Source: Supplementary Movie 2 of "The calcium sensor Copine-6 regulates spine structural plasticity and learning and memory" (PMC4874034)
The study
The authors investigate Copine-6, a brain-expressed protein with two C2 domains (a domain type known for calcium-dependent lipid binding), in mouse brain and in cultured rodent hippocampal neurons. They ask how it behaves when calcium enters neurons and what it does at synapses.

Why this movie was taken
It is the comparison for a movie of GFP-tagged Copine-6. Cultured hippocampal neurons, 14 days in vitro, express untagged GFP (green) and tandem-dimer RFP (tdRFP, red), a cytosolic volume marker. It is a single overlay panel in which green plus red appears yellow. Neither fluorophore is a calcium sensor. NMDA, which activates NMDA receptors, was applied just before the first frame (the Methods give 10 µM in magnesium-free solution). Time-lapse light microscopy, 20 s per frame according to the caption; printed clock 0 to 1200 s. Scale bar 10 µm. Rat or mouse origin is not stated for this movie.

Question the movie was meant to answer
How is GFP distributed within the neuron, relative to the volume marker, over 20 min after NMDA is applied?

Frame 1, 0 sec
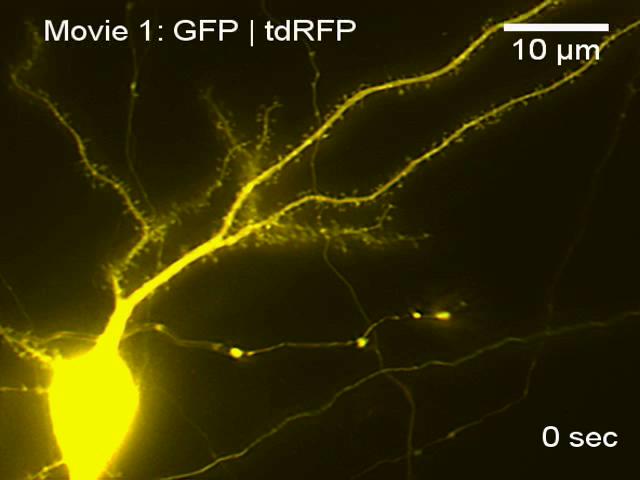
A hippocampal neuron, pyramidal in shape, has filled itself with two soluble proteins, GFP and tdRFP. A thick main dendrite leaves the cell body and forks into branches studded with spines, the small protrusions that receive most excitatory synapses. Thinner, smoother processes crossing the field are probably axons. One, which reaches the base of the main dendrite and may belong to this neuron, carries bright swellings that may be boutons; the swelling nearest the soma has a large body with a small, dimmer spot just beyond it.

At these synapses, glutamate opens NMDA receptors once depolarisation relieves their magnesium block. Bath NMDA in magnesium-free solution bypasses that requirement, so calcium should enter at receptors across the dendrites. A protein with calcium-dependent C2 domains could then leave the cytosol for membranes. GFP has no such domain, so it should keep following cytosolic volume, and any change it shares with tdRFP would point to cell shape rather than binding. Neither protein reports calcium, so its entry is inferred.

At 0 s, NMDA has only just arrived and the neuron looks intact: its dendrites are continuous and unbeaded, and its spines are distinct. GFP and tdRFP overlap through soma, shafts and spines, with no obvious rim at the membrane, though the saturated soma could hide one. The soma and thick dendrite are brightest, as expected where more cytoplasm lies in the light path. The slight marker offset at the swellings also occurs along the dendrites, so it is probably channel misalignment rather than movement.

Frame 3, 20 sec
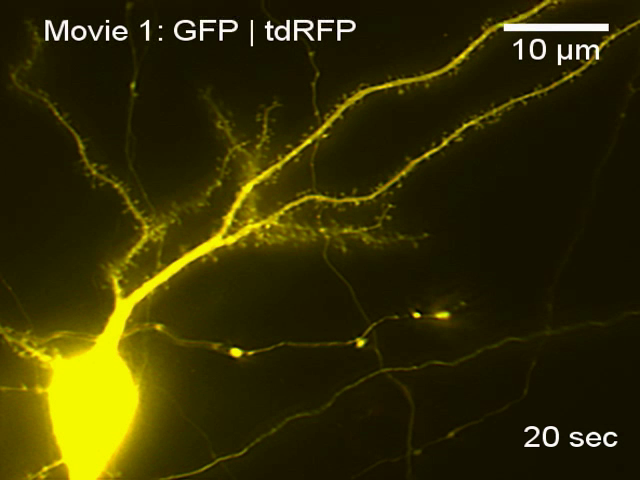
The neuron did not visibly change over the first 20 s. GFP still follows tdRFP from the thick main dendrite into the branches and spines, with no new membrane rim or spots. The dendrites remain smooth and unbeaded, and the spines keep their places and outlines. The small colour differences at one axonal swelling are no larger than a slight offset between the two exposures, so I would not read them as GFP moving.

In other cells, proteins with calcium-binding C2 domains can reach the membrane within seconds of a calcium rise. If NMDA receptors have opened here, 20 s could already be enough for such a protein to relocate, whereas GFP, which lacks a lipid-binding domain, should simply keep diffusing through the cytosol. The steady overlap fits that, but it cannot show that calcium entered. It also suggests that any salt and water entry through open receptors has not yet swollen the dendrites detectably.

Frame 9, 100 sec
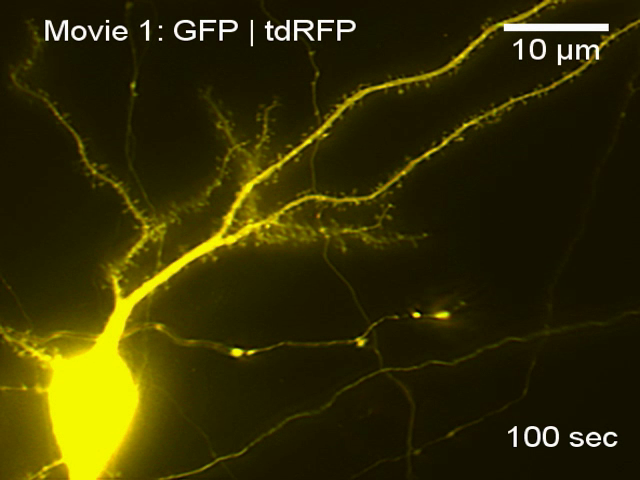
Over the first 100 s of NMDA, GFP still behaves as a freely diffusing protein: it fills shafts and spines together with tdRFP, with no new rim or clusters at the dendrite surface. The neuron keeps its shape too, with smooth dendrites and spines in place. In other neurons, strong NMDA receptor activation can bead dendrites (PMC12502544), which is usually attributed to salt and water entry. Here, any such load is apparently still too small to deform the shafts, or is being pumped out. Calcium may be high by now, but neither protein would show it.

The thin process, probably an axon, is starting to shift its contents. In the swelling nearest the soma, the large body loses roughly a tenth of its signal while the small spot beyond it, present from the start, gains about a third to a half. A faint thickening just on the soma side also dims. Cytoplasm, perhaps around an organelle or vesicle cluster, is probably passing outward between neighbouring sites, as can happen in axons without stimulation. Because both markers share the change, it suggests local volume rather than GFP binding, though a small focus shift could contribute.

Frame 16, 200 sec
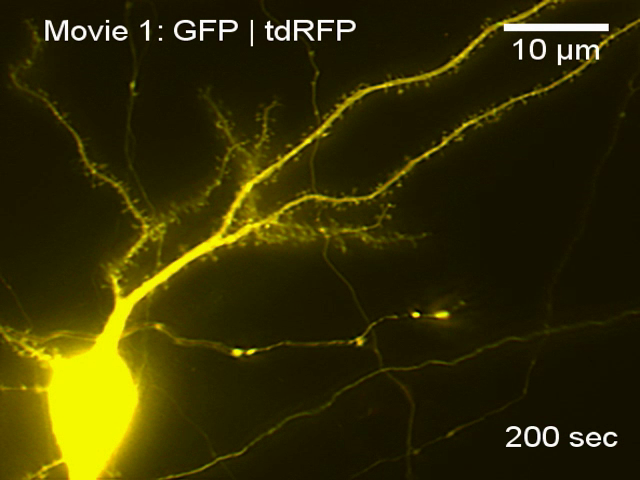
GFP remains evenly distributed with tdRFP 200 s into NMDA, with no rim along the dendrite shafts and no enrichment in spines. The dendrites are still smooth, so the neuron is handling whatever ions have entered without visible swelling or beading.

The outward shift in the axon-like process now looks like a real rearrangement. In the swelling nearest the soma, the large body has lost about a quarter of its starting signal, while the spot about 1.3 µm beyond it has risen to between 1.6 and 1.8 times its own. Neither site travels; one empties as the other fills, so cytoplasm is probably being exchanged between two adjoining bulges. In other axons, neighbouring vesicle clusters can change reciprocally over tens of minutes (PMC3512030), which is one possible cause here. The middle swelling also begins to change, as the knob on its side shrinks by more than a quarter from its starting signal. Both markers share these changes, which favours local volume over selective GFP binding. Ordinary axonal remodelling could do this, so I would not credit it to NMDA.

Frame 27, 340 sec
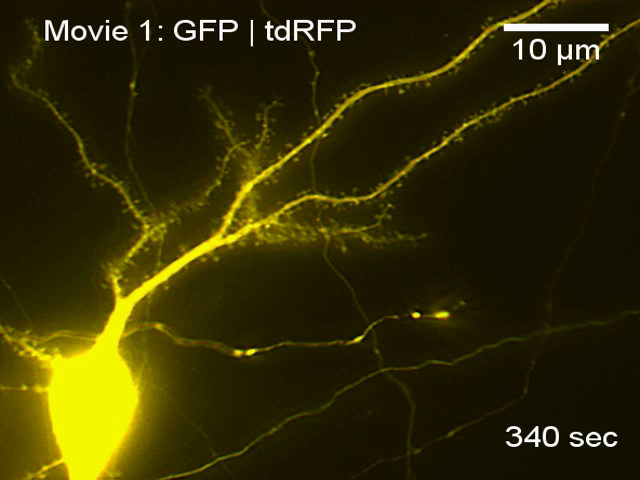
GFP is still spread through the cytosol with tdRFP at 340 s, without a rim along the shafts or selective build-up in spines. The dendrites are smooth and their spines remain in place, so there is still no sign of the swelling or beading that a damaging ion load can cause.

The thin, axon-like process is the active part. Its middle swelling, at the bend, changes from a compact knob beside the shaft to a narrower spindle along the process: about two-thirds of the knob's signal has gone by 260 s, and four-fifths by 340 s. In the swelling nearest the soma, the balance has reversed. The body on the soma side is down to a little over half its starting signal, while the spot beyond it has about doubled and is now the brighter of the two. They remain separate. The outermost pair barely changes. Organelles or vesicle clusters are probably shifting inside these swellings while the cytoskeleton and membrane reshape around them. Both markers follow the new shapes, pointing to moving cytoplasmic volume rather than GFP binding. NMDA could contribute, but ordinary axonal remodelling would look the same.

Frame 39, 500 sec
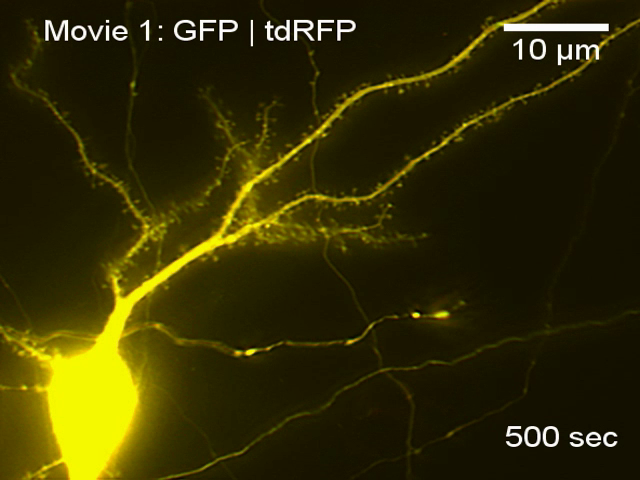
The main dendrites continue to hold GFP and tdRFP together at 500 s, with no new rim or selective filling of spines and no beading. After more than eight minutes, GFP shows none of the relocation that membrane binding should produce, although this neuron's calcium level remains unmeasured.

The thin, axon-like process is still shifting its contents. The bright part of its middle swelling moves a little under a micrometre toward the soma, mostly between 360 and 400 s, then stays as a tapered spindle. In the swelling nearest the soma, the body on the soma side dims further, to less than half its starting signal, while the spot beyond it holds its gain at about twice its own. The two are still separate, so this is a transfer that has levelled off rather than a merger. The outermost pair stays put. The swellings change in different directions, which argues against whole-field drift or uniform shrinkage. Probably, vesicle clusters or organelles are being moved by motors or the cytoskeleton, and the cytoplasmic bulges around them move too. Both markers follow, so this remains a change in local volume, without a clear link to NMDA.

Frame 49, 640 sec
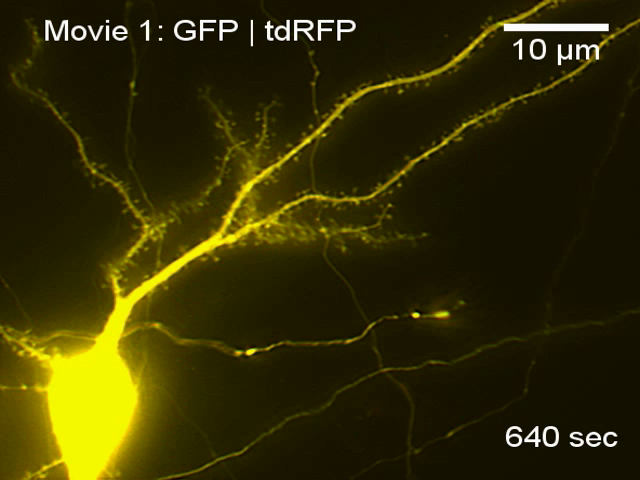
GFP keeps behaving as a soluble, unanchored protein more than ten minutes into NMDA: it shares shafts and spines with tdRFP, with no new rim along the dendrites or selective build-up in spines. The dendrites remain smooth and the spines hold their places. Because calcium is not measured, this shows a lack of relocation during NMDA treatment, not the response to a known calcium level.

The bouton-bearing process is quieter. Its middle swelling loses about another quarter of its signal and merges with the neighbouring shaft, while the shaft toward the soma brightens by roughly a fifth. Cytoplasm has probably spread back along the shaft as whatever held the bulge open dispersed or moved on. Both markers share this, as expected for a drop in local volume rather than GFP release from a binding site.

A much fainter thin process, crossing the dendrites, shows transport. A small spot richer in tdRFP than in GFP runs nearly 6 µm along it between 500 and 560 s, about 0.1 µm per second on average. This is probably an organelle moved by motors. An acidic autolysosome could look this way, because GFP is quenched and degraded there while RFP persists in other cells (PMC9385206), but a tdRFP aggregate is also possible.

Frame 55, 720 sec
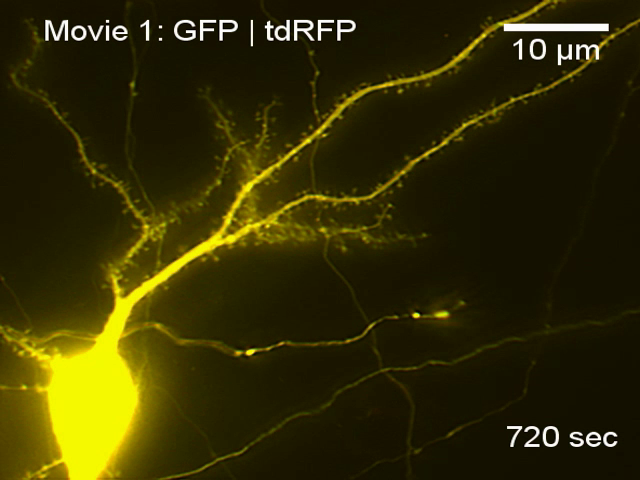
GFP is still moving freely through the cytosol at 720 s: it fills dendrite shafts and spines in step with tdRFP, without a rim or selective build-up. The dendrites stay smooth and the spines keep their places, so twelve minutes of NMDA have not visibly overloaded the neuron's volume control. This extends the control result, but still does not tell us how much calcium entered.

The axon-like process with the bright swellings has settled. Its middle portion stays merged with the shaft, and the swellings on either side keep their form and signal. The earlier rearrangement has therefore lasted, but it has not become progressive beading.

In the fainter process that crosses the dendrites, a small tdRFP-rich spot sits on a slight thickening at a bend at 640 s and has left it by 720 s, reappearing about 1.2 µm farther along. The thickening dims simply because its passenger has gone. This is probably stop-and-go transport of an organelle along microtubules; a focus change would not carry the spot to a new site.

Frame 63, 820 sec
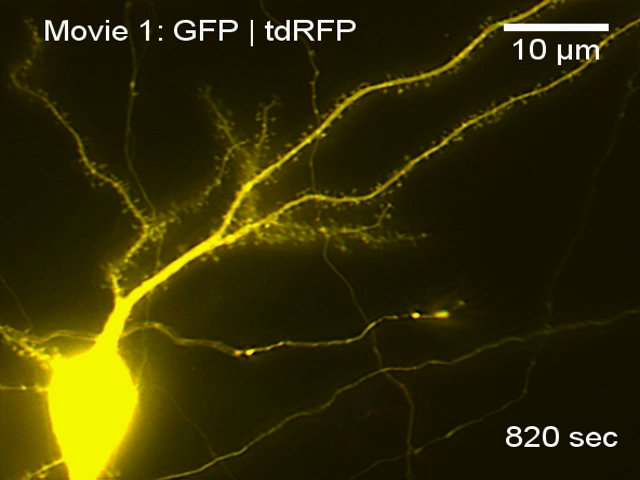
The dendrites are essentially steady from 720 to 820 s. GFP still fills shafts and spines in proportion to tdRFP, and the dendrites neither bead nor develop a rim. Nearly fourteen minutes into NMDA, the absence of relocation looks sustained rather than merely delayed, though a brief response between 20 s samples could be missed.

In the bouton-bearing, axon-like process, the outer pair of swellings stays put. In the swelling nearest the soma, the brighter, outer spot begins to draw in: it shortens from about 1.1 to 0.9 µm along the process and loses roughly a tenth of its signal, while the dimmer soma-side spot barely changes. Cytoplasm has probably started to leave this bulge for the shaft, though the change is close to what refocusing could produce.

In the faint separate process, the tdRFP-rich spot that left the bend pauses at its new site. A second spot farther along makes a short step of about a micrometre and then also pauses. Such long stops are common for organelles carried along axons.

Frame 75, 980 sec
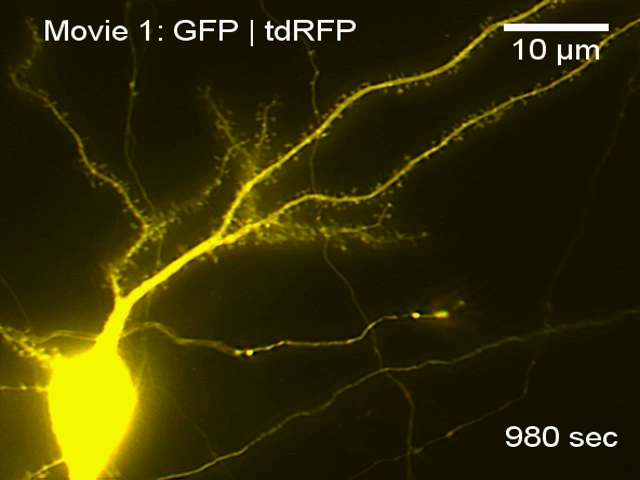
The dendrites stay in the same state from 820 to 980 s, with GFP still dissolved in the cytosol and no sign that it is being recruited to membrane. GFP and tdRFP keep their shared pattern along shafts and into spines, and the dendrites remain smooth. After more than sixteen minutes, a slow build-up of GFP at the surface or in spines is becoming harder to argue for, at least at this resolution.

In the bouton-bearing, axon-like process, the outer spot of the swelling nearest the soma rounds up, shortening from about 0.9 to 0.7 µm and losing nearly another tenth of its signal. The soma-side spot stays dim and in place, so the pair is easier to tell apart. The outer swellings hold their places. Some cytoplasm has probably moved on from the outer spot rather than back into its neighbour.

In the faint separate process, the paused tdRFP-rich spot sets off again, moving more than a micrometre by about 920 s before it is lost where the process passes the bright dendrite. The spot farther along advances too, then steps back. Two-way, stop-and-go movement fits organelle transport better than refocusing, and nothing links it to NMDA.

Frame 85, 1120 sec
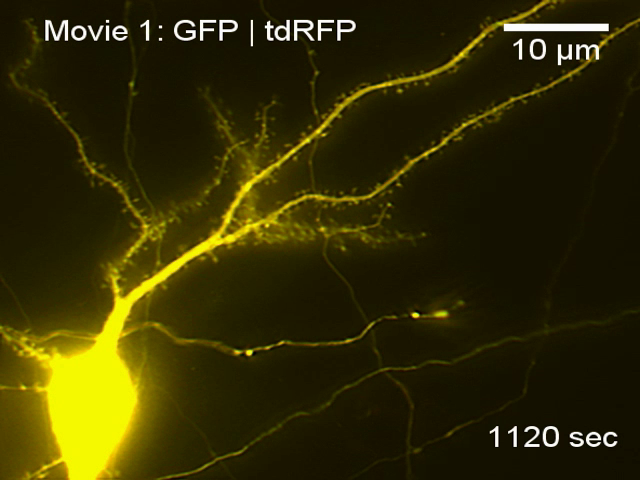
The dendrites do not visibly change between 980 and 1120 s. GFP still shares shafts and spines with tdRFP, without a rim or clusters, and the dendrites stay smooth. This steady pattern need not mean still molecules: in other neurons, soluble GFP usually exchanges between spine and shaft within about a second, so here it is probably being remixed continually between frames.

The thin processes also keep both markers without obvious dimming. A neuron whose membrane had ruptured would be expected to lose soluble proteins, so nearly nineteen minutes of NMDA have apparently left it intact, though delayed injury could come later.

In the bouton-bearing, axon-like process, the outer swellings keep their spacing and the two spots nearest the soma show no clear further shift. They are probably held in place by their cytoskeleton or by adhesion to neighbours. In the faint separate process, transport goes on: after resting until 1040 s, a tdRFP-rich spot steps about a micrometre farther along by 1060 s. Motors there still appear able to move cargo.

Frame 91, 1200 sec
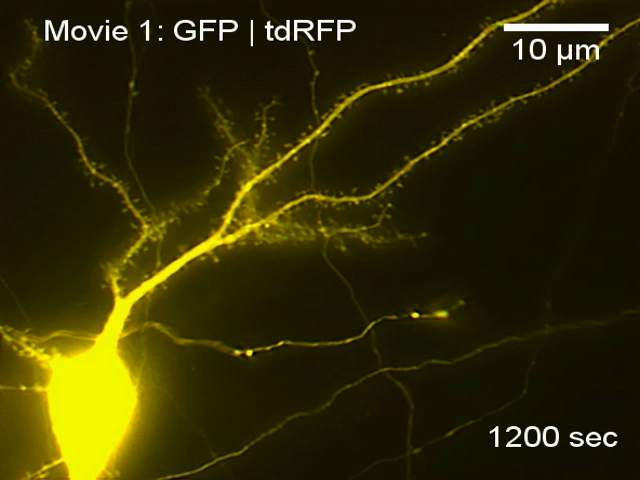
The neuron ends the recording with its dendrites as they began, GFP dissolved in the cytosol and following tdRFP through shafts and spines. From 1120 to 1200 s there is no visible new rim, clustering or dendritic beading. Over 20 min of NMDA, GFP therefore shows no sustained relocation at this resolution, as expected for a protein without a membrane-binding domain. If Copine-6 moves under the same conditions, the GFP tag alone would not readily explain it. Whether cell volume could must be judged from tdRFP in the Copine-6 neuron itself. Calcium entry is still inferred here, so this neuron cannot show that its receptors responded.

The bouton-bearing process also holds still. Its outer swellings lie at its visible end, where a faint fan and a short, thin extension spread beyond them, so the outermost one may be a growth cone rather than the bouton I suggested at first. Its tip does not advance, which would fit a paused growth cone, though growth in 80 s could be too small to see.

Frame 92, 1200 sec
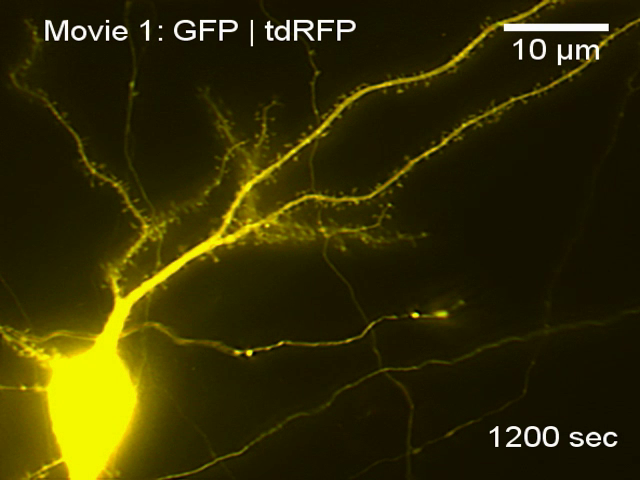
The neuron has had no further time to respond: the printed clock stays at 1200 s, so this frame repeats the final time point and adds no new biology. GFP and tdRFP still share the dendrite shafts, spines and thin processes, and the two spots in the axon-like process's swelling nearest the soma are unchanged. Slight differences in texture along the faint processes come from how the repeated image was stored, and should not be read as cytoplasm moving.

The conclusion therefore stays where it was. In the dendrites and spines, GFP behaves as a soluble protein throughout 20 min of NMDA, while the saturated soma remains uninformative.

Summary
A cultured hippocampal neuron has filled its cytosol with GFP and tdRFP. NMDA in magnesium-free solution should open its NMDA receptors and admit calcium, which can draw proteins with calcium-binding C2 domains to membranes. GFP has no such domain, so it should stay dissolved. From 0 to 1200 s, GFP follows tdRFP through dendrite shafts and spines, without a new rim or clusters. The dendrites stay smooth and the spines remain in place, so there is no visible sign of damaging swelling.

The thin, axon-like process changes most. In its swelling nearest the soma, two adjoining spots exchange dominance: from 0 to about 340 s the soma-side body loses nearly half its signal while the spot beyond it doubles. The two never merge, and from about 720 to 980 s the outer spot shrinks to a round bead. The middle swelling's side knob empties mostly by 260 s. Its bright part shifts toward the soma mainly between 360 and 400 s and merges with the shaft by 640 s, as the shaft brightens. Both markers share these changes, so cytoplasm and perhaps organelles are probably rearranging. In a fainter process, small tdRFP-rich spots move in a stop-and-go way, probably as carried organelles.

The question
GFP stays cytosolic and matches the volume marker in dendrites and spines throughout 20 min of NMDA. The typical GFP/tdRFP display ratio stays between 0.94 and 0.96. Measured in the same way, it rises from 0.71 to 1.12 over 840 s in the companion movie, as Copine-6-GFP gathers in and around spines, so a large relocation would have been detected. The movie answers clearly that there is no large, sustained relocation of GFP, but only partly beyond that. The soma is saturated, fine membrane enrichment could be hidden by blur, and a merged, scaled image gives only an uncalibrated ratio. Responses between 20 s samples could be missed. No frame precedes NMDA, and calcium is not measured, so the movie cannot show that this neuron's receptors responded.

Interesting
The two spots nearest the soma change in opposite directions over about five minutes. Cytoplasm may be following vesicles or an organelle from one bulge to the next, as neighbouring vesicle clusters can change reciprocally in other axons (PMC3512030). I am confident of the transfer but unsure of its cause. Labelled synaptic vesicles and microtubules, imaged with and without NMDA or with the antagonist APV, would test this.

The middle swelling disappears for at least nine minutes while the shaft beside it brightens. I am fairly sure of the shape change, but focus may contribute and no link to NMDA is shown. Faster z-stacks with vesicle and mitochondrial markers would help.

The faint process carries spots with more tdRFP than GFP, one of which covers nearly 6 µm between 500 and 560 s. Acidic autolysosomes, where GFP fades and RFP persists, or tdRFP aggregates could explain them; I am sure of the movement, less of the identity. A lysosome dye would decide. It also shows that tdRFP is not a perfect volume marker everywhere.

The outer swellings lie beside a fan and a fine extension already present at 0 s. The outermost one loses up to a fifth of its signal without moving. They may belong to a paused growth cone; my confidence is low. An actin marker and recordings lasting hours would show whether the tip explores or grows.

